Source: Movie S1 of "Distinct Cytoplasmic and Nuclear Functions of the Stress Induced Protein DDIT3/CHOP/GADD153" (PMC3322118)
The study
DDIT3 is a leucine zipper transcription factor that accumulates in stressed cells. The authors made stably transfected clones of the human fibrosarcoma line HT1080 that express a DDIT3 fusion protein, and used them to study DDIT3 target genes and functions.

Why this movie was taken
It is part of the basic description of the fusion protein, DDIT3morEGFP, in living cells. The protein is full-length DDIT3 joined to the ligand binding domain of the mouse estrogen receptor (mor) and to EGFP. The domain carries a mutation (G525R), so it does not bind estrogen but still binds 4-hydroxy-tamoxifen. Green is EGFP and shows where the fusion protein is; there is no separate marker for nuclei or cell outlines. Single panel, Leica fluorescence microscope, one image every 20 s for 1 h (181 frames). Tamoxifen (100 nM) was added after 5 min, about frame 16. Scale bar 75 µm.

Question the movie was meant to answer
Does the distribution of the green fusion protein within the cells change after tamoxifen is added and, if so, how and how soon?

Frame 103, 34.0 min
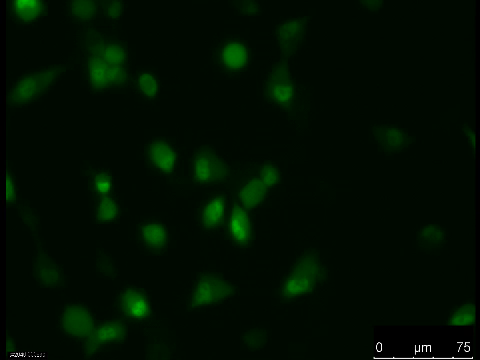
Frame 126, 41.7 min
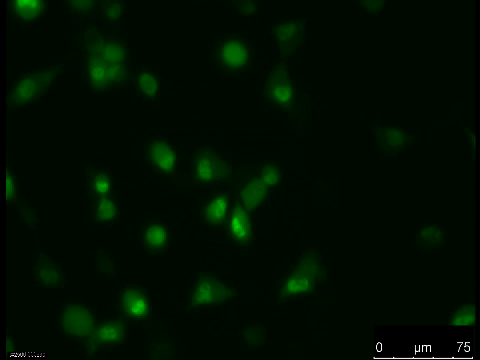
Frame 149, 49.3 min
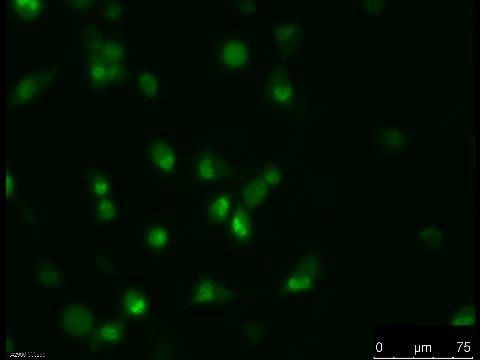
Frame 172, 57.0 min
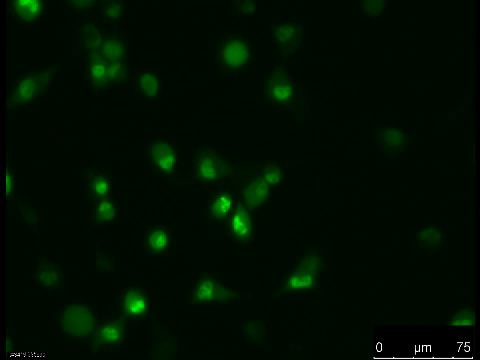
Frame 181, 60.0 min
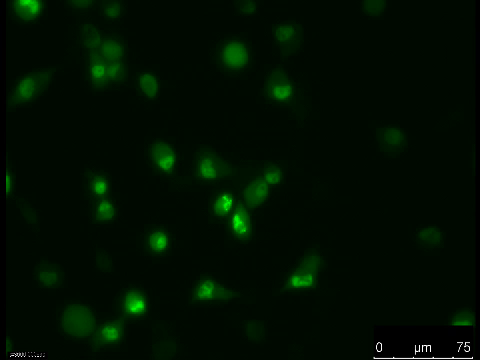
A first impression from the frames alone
Nuclear fusion protein breaks up from a smooth oval into sharp patches and points, and a second cell may begin the same change. Seen: the left spindle cell's probable nucleus is smooth with dim spots at 26 to 41 min, patchy by 44 to 49 min, and divided into bright patches and points from about 51 min. The right spindle cell has broad patches from about 29 min and looks more point-like at 60 min. These are among the brightest nuclei, and the change follows entry by tens of minutes. Inference: once nuclear protein passes some local concentration, it may cluster, bind condensed or CHOP-target chromatin, or enter nuclear bodies. Alternatives are nucleoplasm squeezed between nucleoli as the cell compacts, early apoptotic chromatin condensation, or a focus change. The background does not predict a delayed second step after import.

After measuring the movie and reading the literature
Patchy nuclei emerge gradually; late clustering not shown
The bright nuclei do become patchy, but the patchiness builds up gradually in most of the 14 nuclei measured as the protein enters them, so it is probably protein filling the space around structures it cannot enter, although a small late rearrangement in one cell cannot be ruled out.

After tamoxifen the DDIT3 fusion protein moves from cytoplasm to nucleus. The first reader saw one bright nucleus divide into patches and points after about 45 min, its neighbour perhaps following, and proposed a delayed clustering step.

The movie cannot test the mechanism: it has no nucleolar or DNA marker, z-stack or morEGFP control. One test I could add also came out mixed. If import only filled a fixed pattern, fine contrast should rise in a straight line with nuclear signal. It nearly does in the left cell (R2 0.991), but it bends upward in 6 of 14 nuclei with either of two masks and in 4 of 14 with both. The left cell bends significantly with neither, the right one with only one. The left nucleus also changes its pattern most of all 14 in the last seven minutes (r 0.85; others 0.90-0.98).

Patchiness itself is real: a branched bright figure around dark gaps on the left, patches and two points on the right. Points are one to three pixels of about 0.77 um.

A sudden or cell-specific step is not seen. Granularity on the left climbs from 3.7% at 20 min to 6.2% at 36 min, 8.2% at 47 min and 10% at 55 min, and rises between 30 and 60 min in 13 of 14 nuclei, though trivially in one. Dim nuclei get as granular, the brightest does not, and granularity tracks edge sharpness (rho 0.79) but not clearly brightness (0.37, p 0.20). The bends lie at very different signals, so no common concentration threshold appears. The right nucleus has its pattern from 33 min; the left one measurably only from about 47 min.

Optics contribute: all 14 cells brighten and dim together every 9-10 min, and the 51-56 min 'break-up' falls on an upswing. Granularity still grows from peak to peak, and in 6 of 14 cells faster than edge sharpness, so focus is not the whole story.

The likeliest account, about 62%, is filling of nucleoplasm around excluded structures, probably nucleoli (inferred). GFP-estrogen receptor avoids nucleoli and stays diffuse with 4-hydroxytamoxifen (PMC3009626). Late clustering keeps about 15%: a 10% redistribution would be missed in the right cell, and the same group saw nuclear granules with the FUS-DDIT3 oncoprotein (PMC2804592). The source paper does not discuss texture; its Fig 1B nucleus is smooth but nearly saturated. A confocal series with a nucleolar marker and morEGFP would decide.

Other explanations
1. Real late clustering, chromatin binding or nuclear bodies, about 15%. For: L's low 160-to-180 pattern match (1 of 14), R's tracked-mask bend, other upward bends, points at 56-60 min. Against: gradual onset; no clear relation to brightness (rho 0.37, p 0.20); bends lie at very different nuclear signals (about 62-178), so no common concentration threshold. The test is weak: adding three artificial spots from frame 134 (10% strength) gave p 0.013 in L but was missed in R (p 0.34); 20% was detected in both; the fitted bend did not fall at the injected onset in L, and D was already significant without spots.
2. Focus, nuclear rotation or thickness change as the main cause, about 15%. For: shared oscillation in 14 cells, L's 51-56 min period on its upswing, and blur of about 1 px mimics the change. Against: granularity still rises from peak to peak.
3. Early apoptosis, about 5%: cells contract, but no obvious fragmentation of L or R in the crops to 60 min; no caspase marker; the paper reports no rise in apoptosis (data not shown).
4. Video compression, about 3%: difference spikes every 30 frames, but jumps in L's granularity there are only 0.1-0.4 from frame 90 on.

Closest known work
Nearest, opened: PMC3009626. GFP-ERalpha in MCF-7 cells is excluded from nucleoli in all conditions, makes foci with estradiol or SERDs, and stays diffuse after 1 h of 4-hydroxytamoxifen. Same: estrogen-receptor ligand domain, GFP, 4-hydroxytamoxifen, 1 h. Differs: full receptor, other cell line, fixed cells. It shows that gaps are ordinary and that the drug need not cause foci; it does not test the DDIT3 part.
PMC2804592 (opened; same group): FUS-DDIT3-GFP granules in HT1080 nuclei recruit CDK2 and cyclin E; GFP alone is smooth. Differs: oncogenic fusion, steady state.
PMC1805765 (opened): the viral leucine-zipper protein HBZ-SP1 forms nuclear bodies and loses that pattern without its ZIP domain.
PMC2889895 and PMC11506083 (opened by keyword): no passage found on the texture of normal DDIT3. Thelin-Jarnum 2002 is cited in these papers but was not opened.
Left as new: only an untested possibility, a late rearrangement of normal DDIT3 fusion protein in one cell.

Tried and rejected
My first claim that strict linearity of contrast with nuclear signal is decisive was withdrawn: the added test bends upward in 6 of 14 nuclei by each mask, and the two masks disagree for R, C, E and F. Its positive control is only partly sensitive. Hole and peak counts passed on synthetic images but missed the ring visible in cell F and the gaps in L, so they are not evidence. Before about 20 min masks follow the whole cell, so early area and texture were not interpreted; M's mask covers more than the nucleus. Area loss mixes cytoplasm leaving the mask with shrinkage, so nuclear shrinkage itself is not shown. Clipping rejected.

